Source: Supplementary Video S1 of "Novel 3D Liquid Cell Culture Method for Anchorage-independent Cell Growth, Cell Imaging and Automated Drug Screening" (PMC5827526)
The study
The authors test a low-molecular-weight agar, which they call LA717, as an additive to liquid culture medium for growing human cancer cells in 3D on low-attachment plates, and examine its use for imaging and anti-cancer drug testing.

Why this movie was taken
It is part of the basic description of cultures with and without the additive. A549 human lung carcinoma cells were seeded at 10,000 cells/mL, 100 µl per well, in a 96-well flat-bottom low-attachment plate, and kept at 37 °C with 5% CO2. Left panel: medium without LA717. Right panel: medium with 0.03% (w/v) LA717 (the supplied description of this panel is cut off, so this is inferred from the two conditions listed). The images are greyscale; no fluorescent marker is mentioned. Imaged on an EVOS FL Auto every 30 min for 42 h. No clock or scale bar is seen in the frames supplied.

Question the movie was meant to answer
How do the positions of the cells and their contacts with one another behave over time in each medium?

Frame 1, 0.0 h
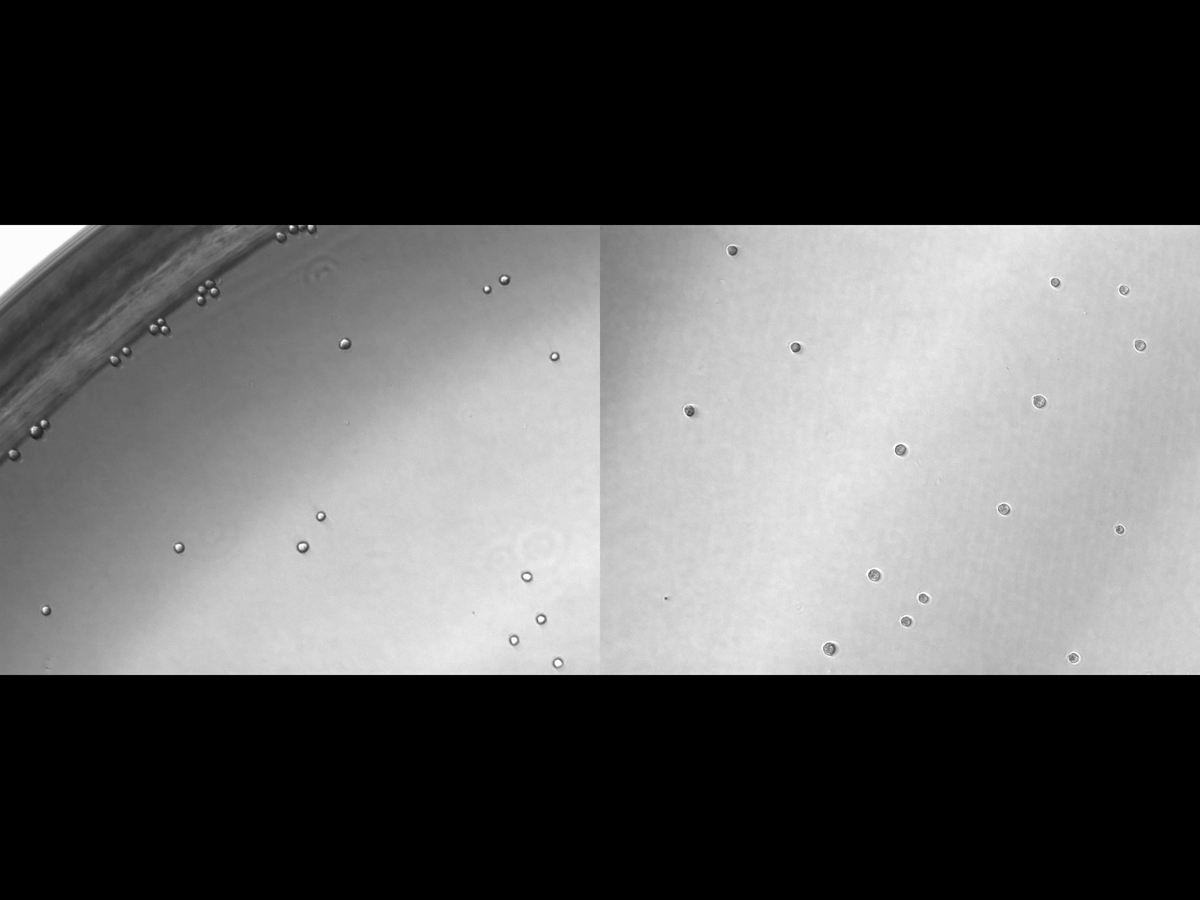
A549 cells are epithelial lung carcinoma cells that, on ordinary plastic, grip the surface through integrins, spread and crawl. The low-attachment plate denies them that foothold, so they must survive and divide without anchorage, and the main adhesion left to them is to one another, probably through cadherins. With little traction available, their positions should depend largely on sedimentation and fluid movement, which can bring cells together by chance. LA717 probably forms a weak network in the medium that resists such drift, so the experiment asks whether cells meet and aggregate freely without it and stay apart with it, where a multicellular group would have to arise mainly by division.

At the start, the cells in both media are round and show no visible protrusions, as expected for freshly dissociated cells that have not spread. In plain medium, most cells in the open well are single, with a few loosely paired, but others already sit in groups of about two to four along the well wall, probably carried there during seeding or settling; whether they adhere or merely touch cannot be told yet. With LA717 (inferred), the cells are scattered singly, a few close but separate. This field includes no wall, so gathering at the edge cannot be compared between the media.

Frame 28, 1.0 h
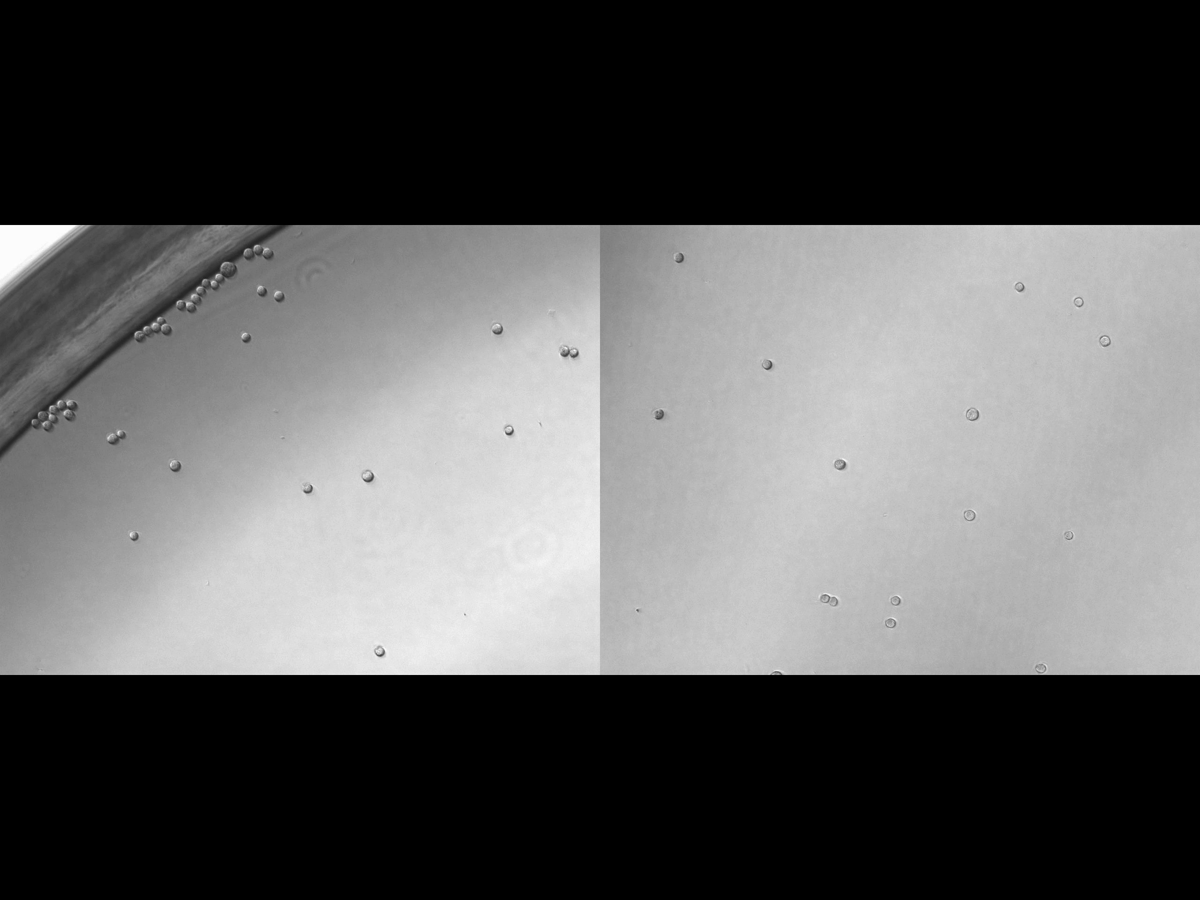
In plain medium, moving fluid is probably sweeping the unanchored A549 cells around and feeding them to the well wall. By half an hour the wall groups have slid along the edge in the same direction, largely keeping their membership, and by 1 h about nine cells sit in one cluster, probably several of those groups run together. So gathering at the edge is not only a seeding effect, as I first suggested. Round cells carried over many diameters argue against crawling. The clusters are still loose, with each cell outline distinct, so adhesion may be only starting.

With LA717, the cells shift just a few diameters, mostly together, and roughly keep their arrangement: drift is restrained, not abolished. One larger cell elongates at half an hour and is two smaller touching cells at 1 h, a division completed without anchorage. The daughters stay side by side, so this contact arose by division, not collision.

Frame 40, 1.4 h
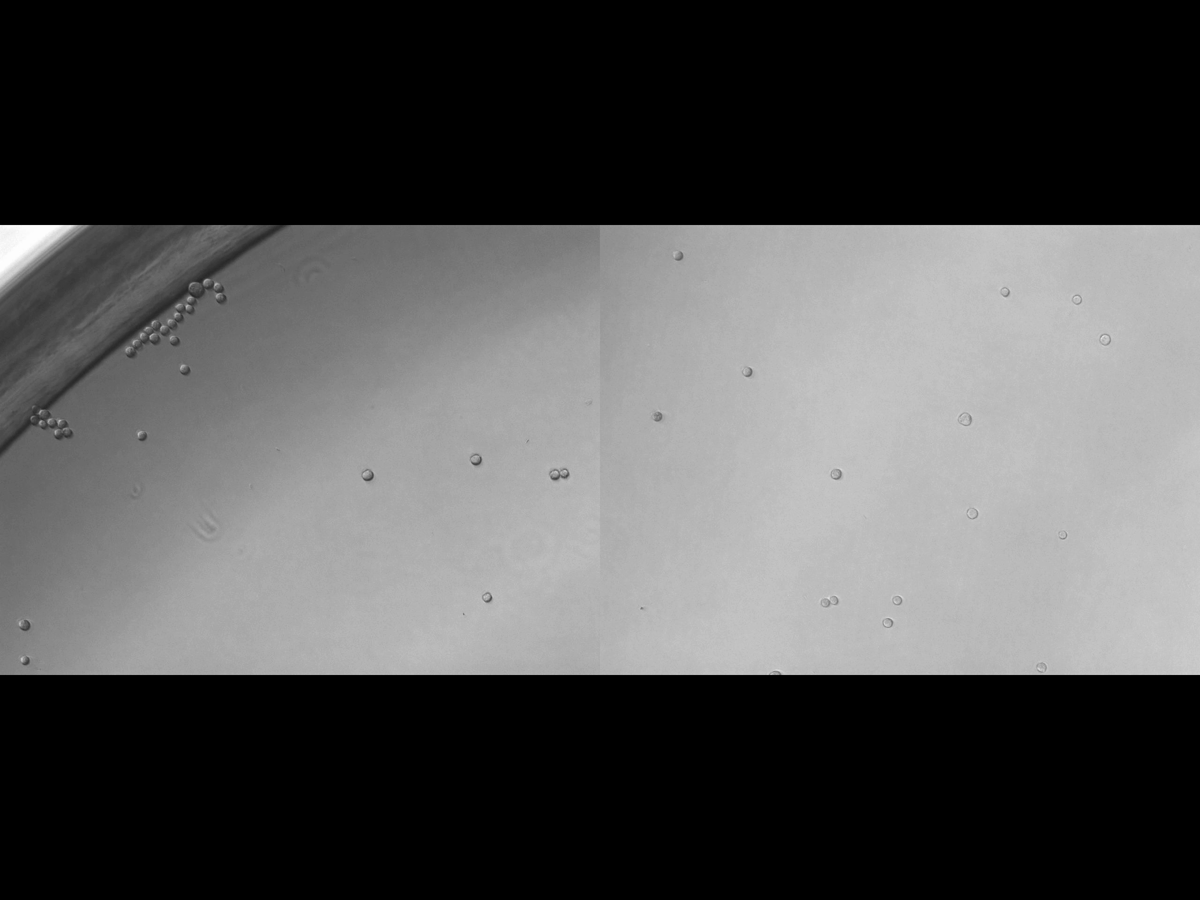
In plain medium, the unanchored A549 cells are still being carried along, and the wall is turning separate groups into one packed row. The cells at the trailing end slide about five diameters along the wall, in the same direction as before, while the leading end advances less than two, closing the gaps into a continuous cluster of about 20 cells. Something ahead of the leaders, or slower fluid there, probably makes the row close up from behind. The nearby nine-cell cluster has stayed against the wall but swung into a new shape, so its contacts probably still let cells roll past one another. In the open well, a touching pair seems to have travelled about ten diameters intact, which suggests real adhesion, though half-hour sampling makes its identity uncertain.

With LA717, no new contacts form and the daughter cells remain side by side. Most cells barely move, but a few shift one to two diameters alone. That qualifies my earlier picture of mostly shared drift: restraint probably varies locally or with a cell's depth in the network.

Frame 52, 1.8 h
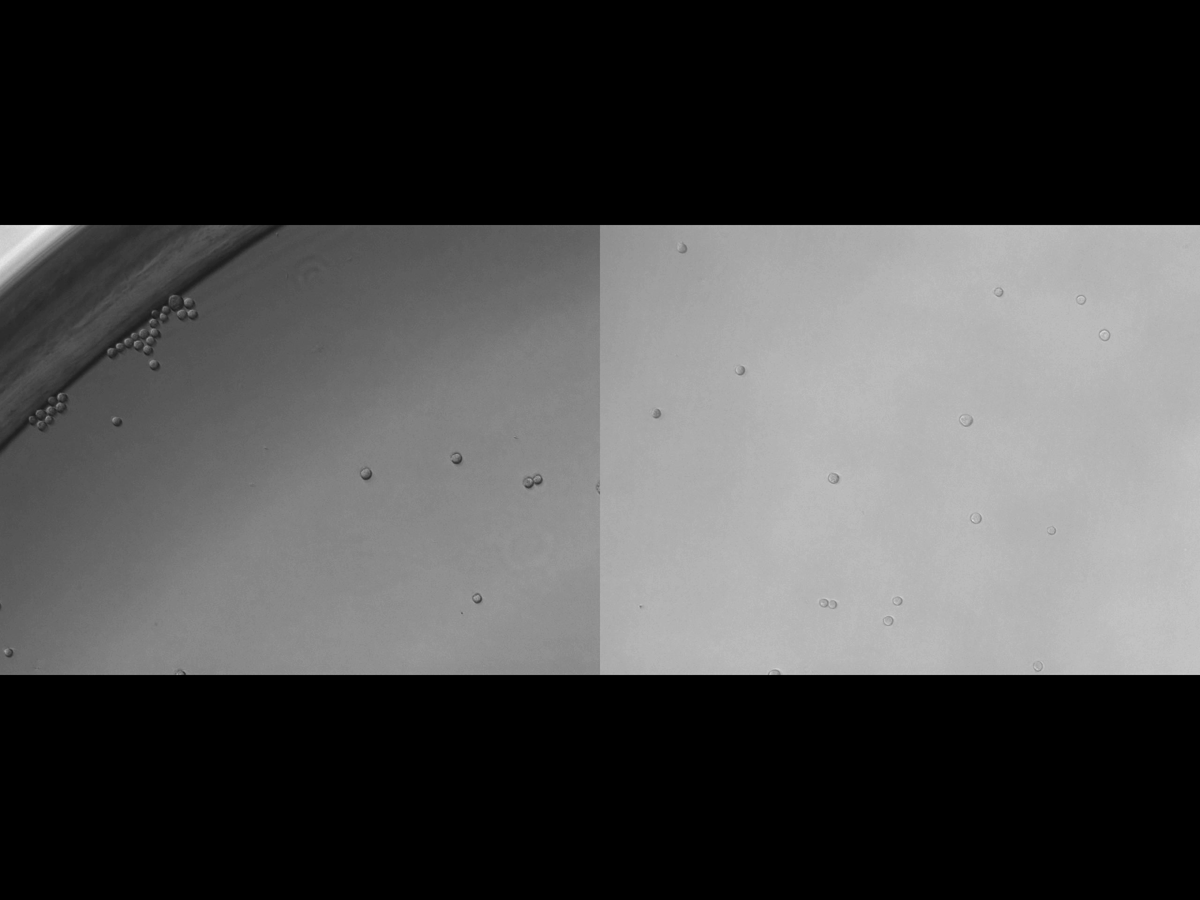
In plain medium, probably the same slow flow still carries unanchored A549 cells toward and along the wall, but more gently. Open-well cells shift from almost nothing to about two diameters, mostly wallward, and debris drifts that way too, favouring passive transport over crawling. The touching pair moves two to three diameters and turns slightly without separating, strengthening the case that its cells adhere.

The large wall cluster slides along the edge and bunches up, narrowing the gap to the nine-cell group, while a nearby single cell is carried almost into contact with it. The smaller group swings from a chain projecting into the well to a compact patch against the wall. Its contacts thus hold cells together but still permit rearrangement; distinct round outlines show no tight compaction yet.

With LA717, most cells move a diameter or less, in differing directions, supporting local restraint. The daughters remain together after a slight turn, and no new contact forms.

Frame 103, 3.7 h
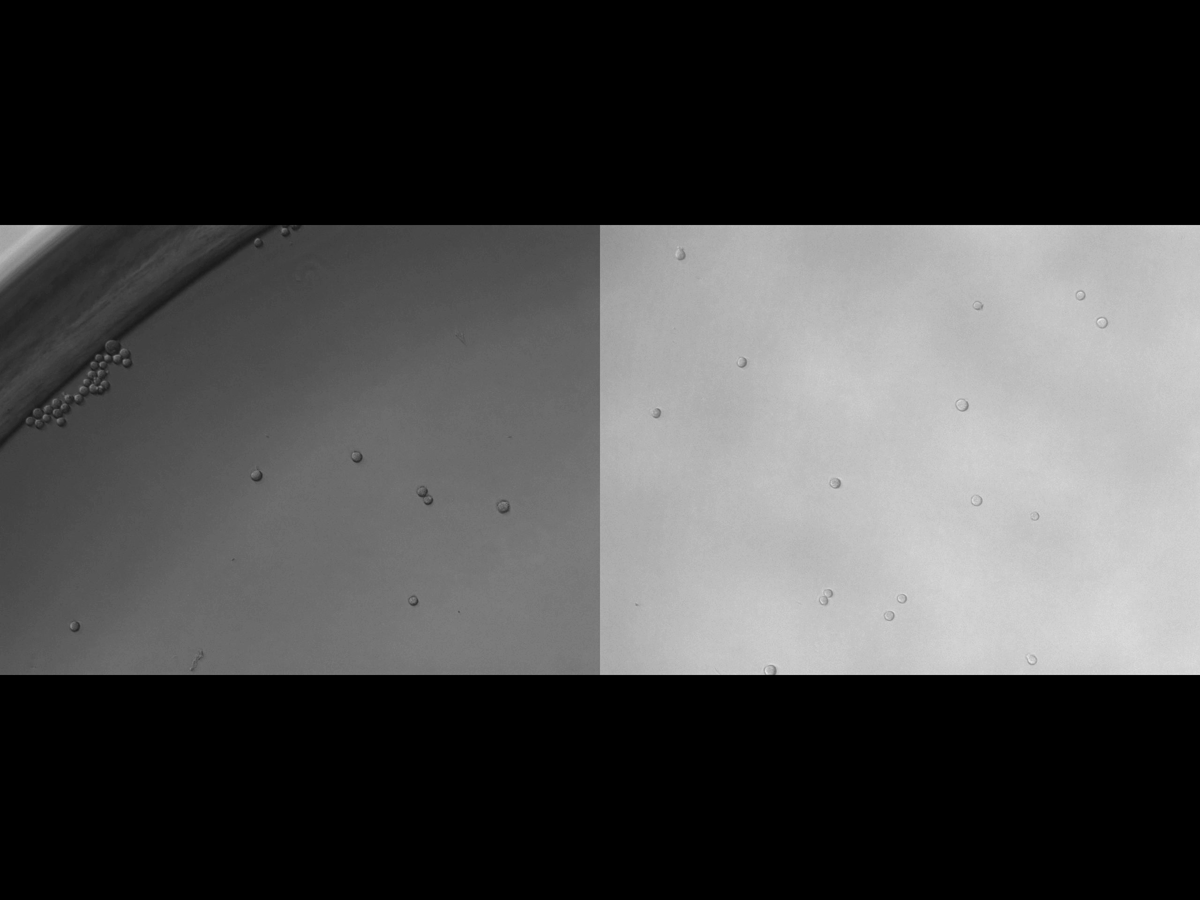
In plain medium, flow is probably still carrying unanchored A549 cells to the wall and joining groups there. The large wall cluster slides along the edge into the nine-cell group, which hardly moves, and the nearby single cell is apparently swept in too. They form one continuous mass of roughly 30 cells that persists, but as two packed lobes linked by a narrower bridge, with cells still distinct, so there is contact but no compaction. A few new cells then enter along the wall behind it.

Open-well cells travel about five to nine diameters wallward, still round. The pair covers about nine and swings nearly a quarter turn without parting, good evidence of adhesion. Some debris, however, stays almost still as a cell passes it, so it no longer supports flow, unless those specks are stuck to the plate; rolling cells remain likelier than crawling.

With LA717, cells shift about two diameters or less and form no new contacts. The daughters pivot around each other yet stay joined.

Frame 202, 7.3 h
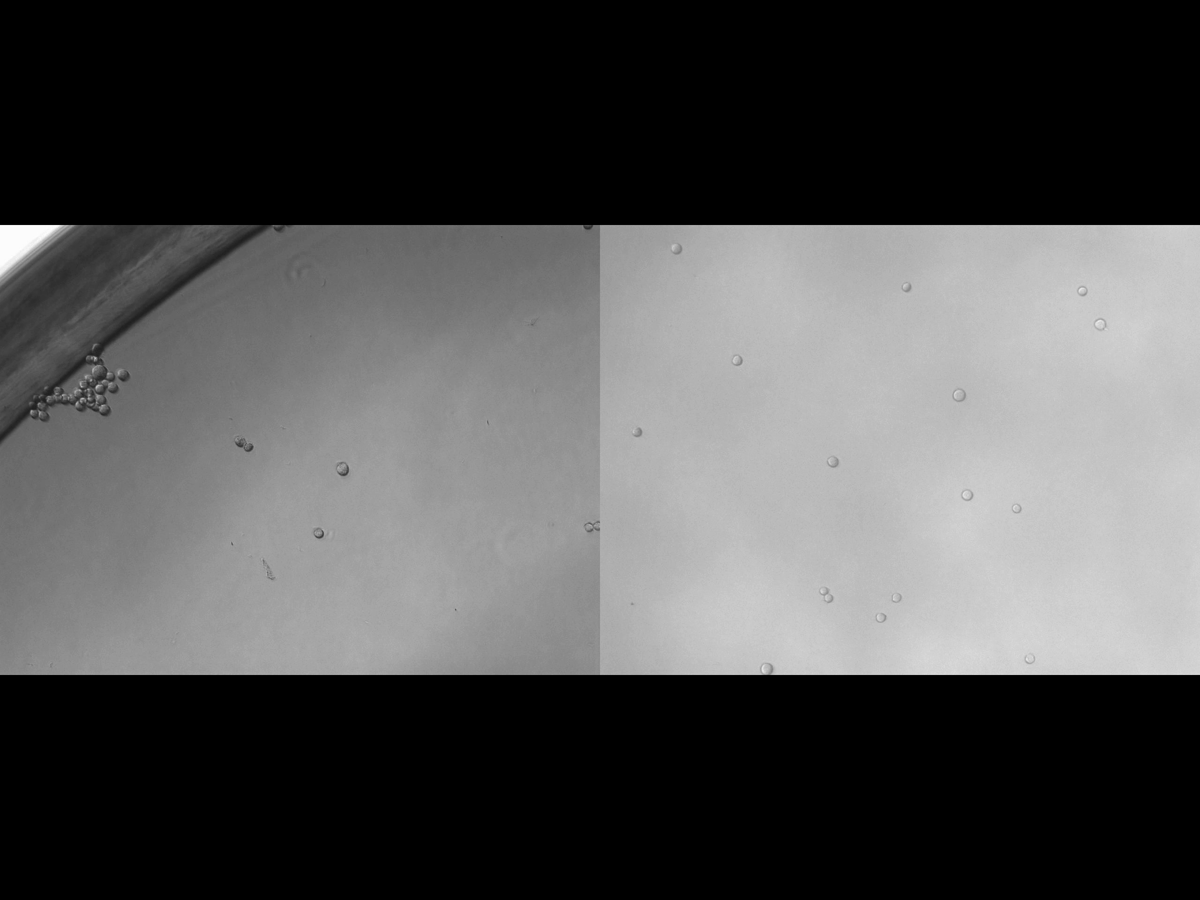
In plain medium, fluid motion is probably still delivering unanchored A549 cells to the wall, where contacts hold but the group keeps reshaping. Its two lobes buckle into an open loop by about 5.5 h. One single cell docks by 6.1 h, a group of about five slides down the wall into it, and another single cell probably joins by 7.3 h, as the loop closes into a denser clump. Round outlines remain distinct, so this looks like adhesive cells packing together, not yet true compaction.

Open-well cells travel about 10 to 15 diameters wallward, still round, and the pair stays joined. A loose filament tumbles along a different course past motionless specks, so the specks are probably stuck down, reviving the case for flow, perhaps varying with depth.

With LA717, most cells shift about two diameters or less, but one drifts roughly six, mainly between 4.9 and 6.1 h, so restraint is uneven. No new contact forms; the daughters pivot but remain together.

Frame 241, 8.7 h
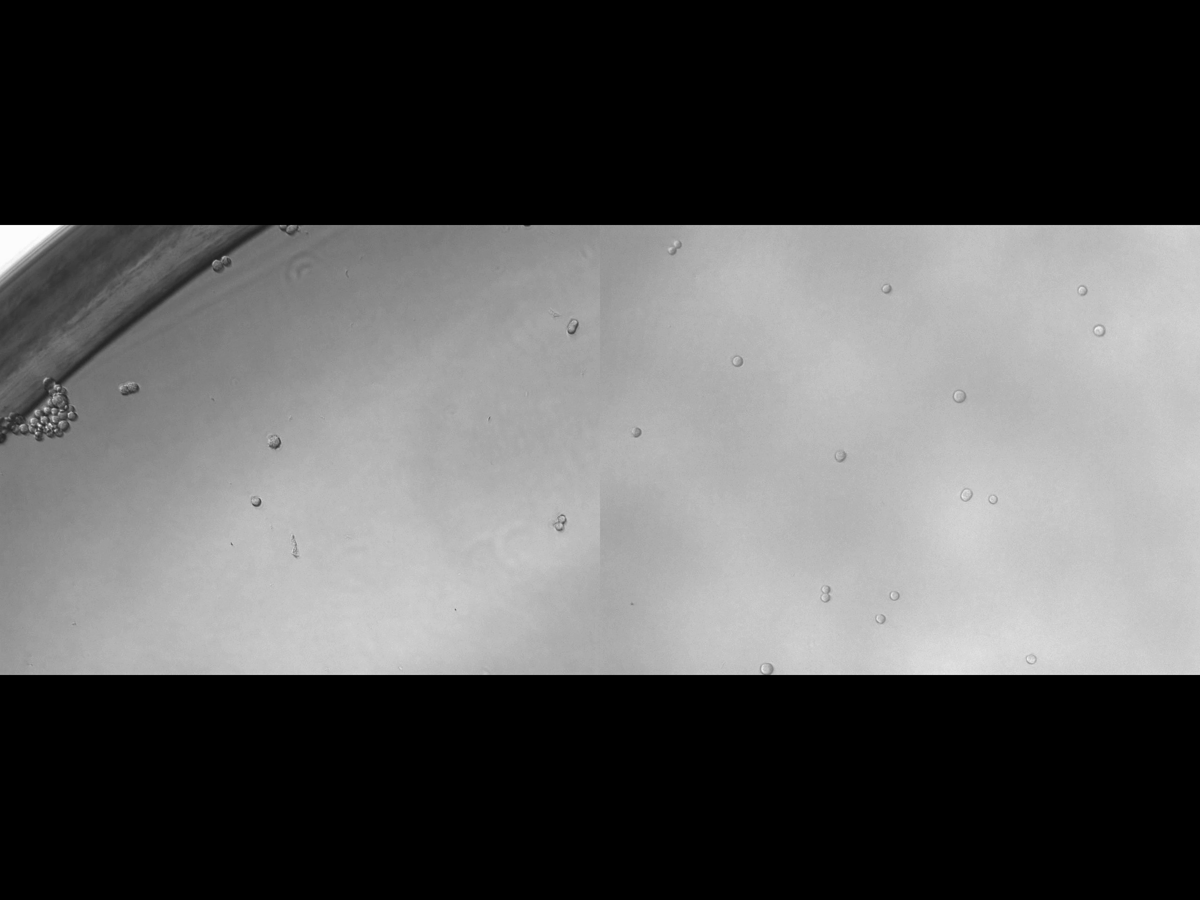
With LA717, a second multicellular contact now arises by division: one round A549 cell at 7.3 h is replaced by two smaller touching cells at 7.7 h, which then pivot but stay joined. The first daughter pair also remains together, so the additive permits cytokinesis without anchorage and does not pull sisters apart. Most cells barely move, but one drifts about two diameters and halves its gap to a neighbour without touching it, so collision is probably less likely here, not excluded.

In plain medium, the wall cluster slides on, partly out of view, and folds into a denser patch, most clearly after 8.2 h. Its outlines stay distinct, so this remains packing. Single cells travel about six diameters wallward and the joined pair about ten, while further small groups arrive along the wall and from the open well. The loose filament holds its distance from the wall, about 20 diameters, and drifts parallel to it, opposite in sense to the groups sliding along the edge. Cells and filament thus ride different streams, suggesting circulating flow that differs with depth, perhaps thermal convection.

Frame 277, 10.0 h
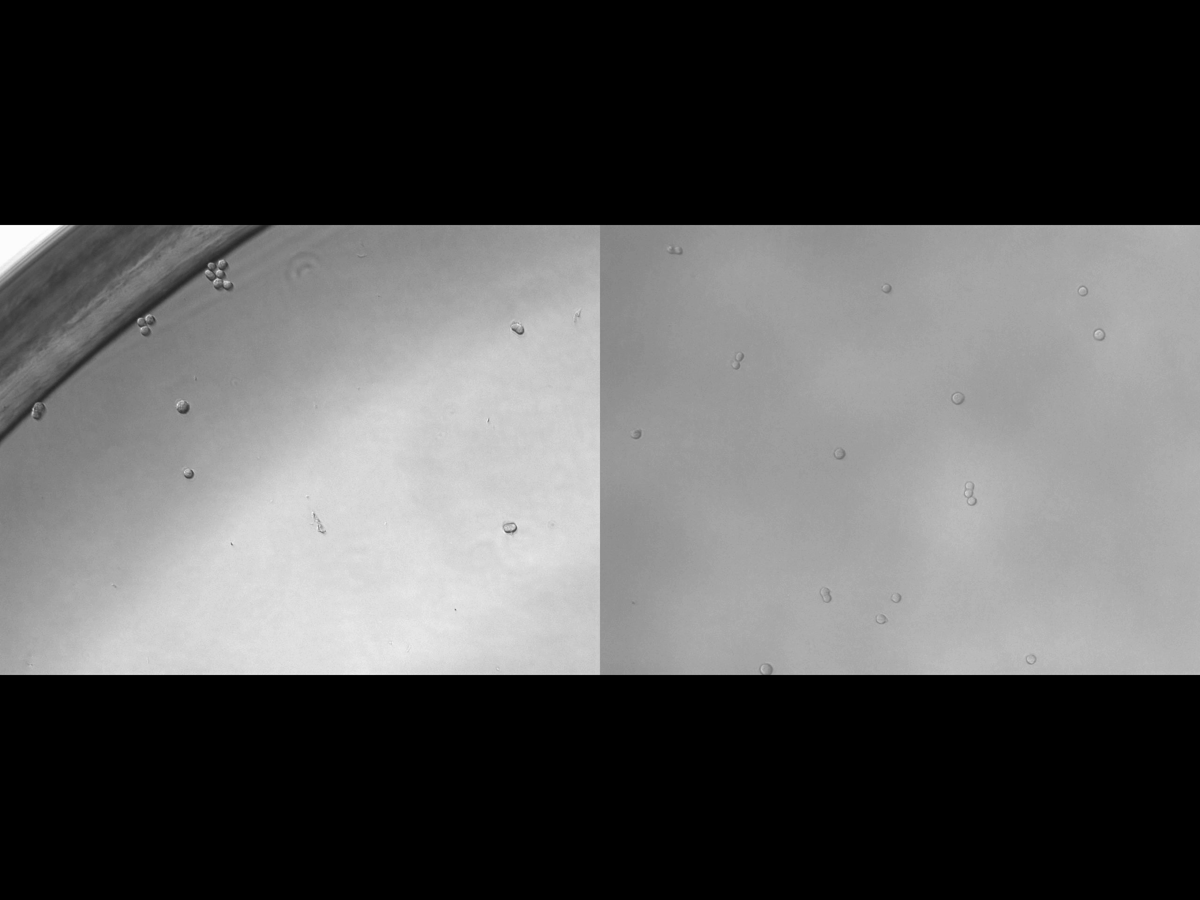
With LA717, cells still divide in place, but A549 sisters are no longer the only cells that touch. The large cell next to the drifting neighbour splits by 9.1 h; the neighbour keeps closing the two-diameter gap, and by 9.5 h all three sit in a touching row that persists. This contact combines division with encounter, so the additive limits collisions without preventing them. Another single cell becomes a pair by 9.5 h, while the two older sister pairs stay joined.

In plain medium, transport continues: the large clump slides out of view, groups of about seven and three or four follow along the wall, and a pair docks there. Open-well cells move about four to eight diameters wallward.

Two drifting open-well bodies show the first hint of compaction. One is already a single smooth oval at 8.7 h; the other, two notched beads then, fills its notch by 9.1 h and from 9.5 h keeps one smooth outline with an internal seam. Rotation may contribute, but both hold the shape as they tumble, so their cells are probably enlarging a shared contact. In other systems cadherins widen contacts by adding adhesion tension and by lowering cortical tension there (PMC3722483).

